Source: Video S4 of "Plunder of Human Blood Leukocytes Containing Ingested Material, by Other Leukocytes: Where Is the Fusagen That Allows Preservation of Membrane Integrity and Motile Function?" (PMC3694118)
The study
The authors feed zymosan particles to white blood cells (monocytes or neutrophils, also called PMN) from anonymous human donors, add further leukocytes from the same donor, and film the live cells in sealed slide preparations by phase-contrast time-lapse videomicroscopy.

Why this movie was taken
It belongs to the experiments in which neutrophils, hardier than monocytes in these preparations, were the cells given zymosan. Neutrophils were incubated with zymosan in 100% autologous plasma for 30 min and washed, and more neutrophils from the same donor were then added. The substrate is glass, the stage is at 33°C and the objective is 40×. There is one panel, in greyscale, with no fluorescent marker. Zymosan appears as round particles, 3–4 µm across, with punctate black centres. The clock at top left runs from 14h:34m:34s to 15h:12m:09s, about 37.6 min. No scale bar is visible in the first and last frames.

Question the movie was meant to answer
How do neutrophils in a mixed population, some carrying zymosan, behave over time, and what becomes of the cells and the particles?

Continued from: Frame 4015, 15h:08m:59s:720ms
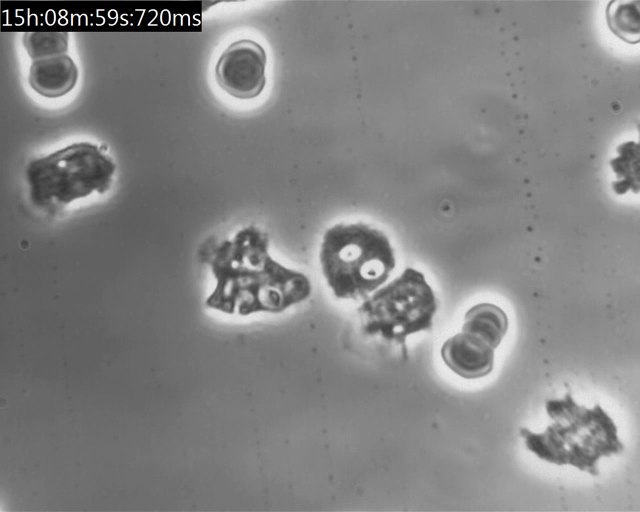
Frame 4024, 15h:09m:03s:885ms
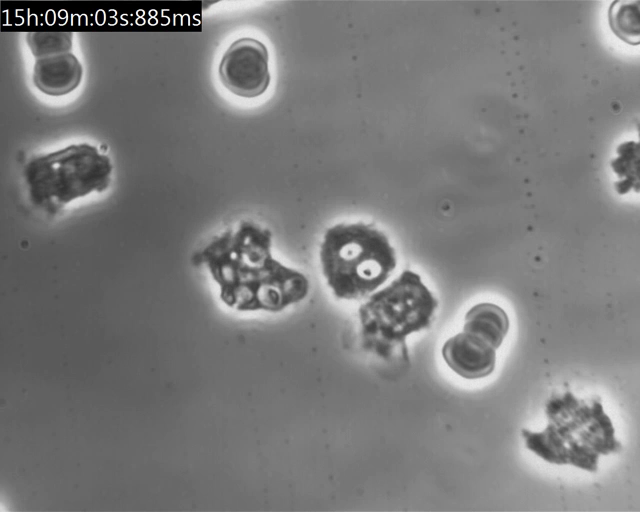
The recipient neutrophil is committing to its new front. Within 4 s its frayed side lobe, pale a moment ago, thickens and reaches about 1–2 µm outward as a dark point, while the pointed lower corner on the same side withdraws about 2 µm and its notched base rounds off. Fresh actin assembly above and contraction with adhesion release below would explain the pairing. Its zymosan stays inside, in nearly the same arrangement, so the reshaping is mostly cortical.

In the two-particle cell, the particle nearer the vacuolated neutrophil moves back inward by about 0.5 µm, with dark cytoplasm and a narrow pale gap still separating it from that visitor. This favours cortical rocking over the visitor pulling it. The visitor instead pushes a frayed lobe about 2 µm out at its lower free end, beside its thin fibre, with a fainter veil beyond, probably a thin lamella. Its ruffling is therefore directed away from the cargo, and nothing has changed hands.

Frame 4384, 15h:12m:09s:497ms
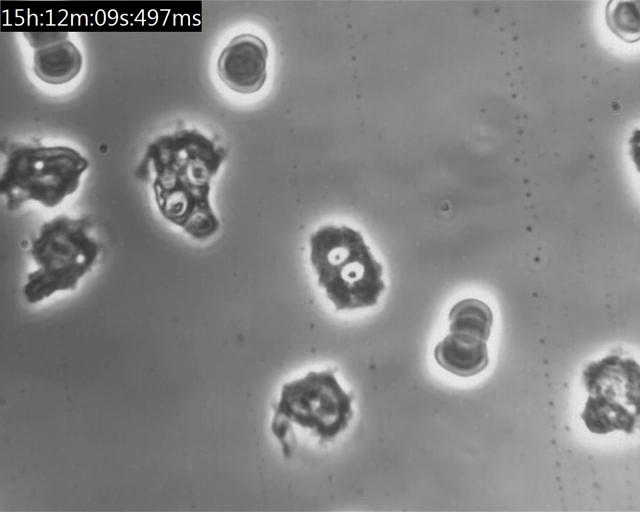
The encounter ends without another transfer. The vacuolated neutrophil slides around the lower side of the two-particle cell and breaks their broad contact by about 15h:09m:45s. It lingers within a few micrometres for over a minute, still ruffling, and leaves only after about 15h:11m:07s, still without obvious cargo; it ends roughly 15 µm from where the contact broke. Its host keeps both particles, which rock back and forth as a pair, supporting cortical movement rather than extraction. Even broad contact is therefore insufficient; sealed phagosomes or weak receptor engagement could explain this.

The recipient neutrophil follows its upward front for about 40 s, swings its frayed margin left by 15h:10m:09s, then turns upward again, while the blunt, particle-bearing rear keeps trailing toward its former host. A stable myosin-rich rear probably lets competing actin fronts steer it: it gains about 17 µm in three minutes, slower than the fastest cells seen but with its cargo retained.

Another neutrophil crawls in at roughly 12 µm/min and slows close below the left-hand one, making no contact with the loaded cells before the movie ends. The tracked donors and recipient finish phase-dark and active, so these handovers occurred without visible lysis.

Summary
Neutrophils hunt by building an actin-rich front, contracting the rear and testing whatever they touch; zymosan, probably held mainly through CR3 in human neutrophils [PMC3551912], gives them something to grip. At 14:34:34 two compact cells carried two and four particles among migrating neutrophils. An apparently unloaded neutrophil reached the two-particle cell by 14:35:23, stayed on its flank, and held one particle by 14:39:43 and both by 14:45:40. It then crawled off with them in its rear and reached the four-particle cell by 14:49:39. During some 15 minutes of close contact it very probably gained a third particle around 14:56, then folded its margin over a fourth at about 15:02:41. The two were parting by 15:03:55 and separate by 15:06:15. The recipient then held at least four particles and its host two. At 15:12:09 that distribution persists and both cells are phase-dark and active. Receptor grip plus actomyosin pulling probably drove these handovers; extrusion by the hosts could have contributed.

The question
The movie answers this partly, but clearly for these few cells. Loaded neutrophils survive and reshape, and particles can pass from living host to living neighbour without visible lysis. The first encounter is clearest, from 14:34:34 to 14:46:38, because the cells separate cleanly. In the second, the host still held all four particles when a gap opened at 14:53:30, three lay on each side of the clefts at 14:58:13, and two against four at 15:03:55; only the moment of the third handover is hidden by the blurred border. Other contacts ended without transfer, so contact alone is insufficient. A companion movie of the same study, made in decomplemented serum, also shows particles passing between motile neutrophils, so active complement is not essential. The movie cannot show whether phagosomes were sealed, whether donor membrane moved too, whether chemotaxis brought cells together, or how often this happens. In zebrafish, living neutrophils hand fungal spores to macrophages through a tethered contact, with donor phagosome membrane carried along [PMC6746390]; whether that happens here is open. One blebbed cell near 14:49:39 may have been dying; its fate is unknown.

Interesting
One neutrophil was the recipient in both encounters, while visitors to the same hosts left empty. It may be primed or richer in receptors, or simply stayed longer. Confidence is low, from one cell. Stain for CR3 and Dectin-1, block each, and score transfer against contact time.

A particle's bright surround fades after it changes hands. The first one transferred was bright until about 14:41 and had dimmed markedly by 14:43. The large one taken at about 15:02:41 stayed as bright as before until 15:05:42, then lost about three quarters of its brightness by 15:08:35, while a particle left in the host stayed bright throughout, so focus is an unlikely cause. A roomy, fluid-filled host compartment may be replaced by a tight wrap that is completed around the time the cells separate; differing cell thickness could contribute. The fading is clear, its meaning uncertain. Membrane dye, pH-sensitive zymosan and electron microscopy would test it and show whether transferred particles carry donor membrane.

The first donor barely travelled until several minutes after losing its cargo, then moved about 14 µm by 14:58:58. Cargo or contact may suppress polarity, yet the recipient migrates with at least four particles, so load alone seems insufficient. Confidence is low. Track many cells before and after transfer with actin and myosin reporters, using neutrophil-like cell lines.

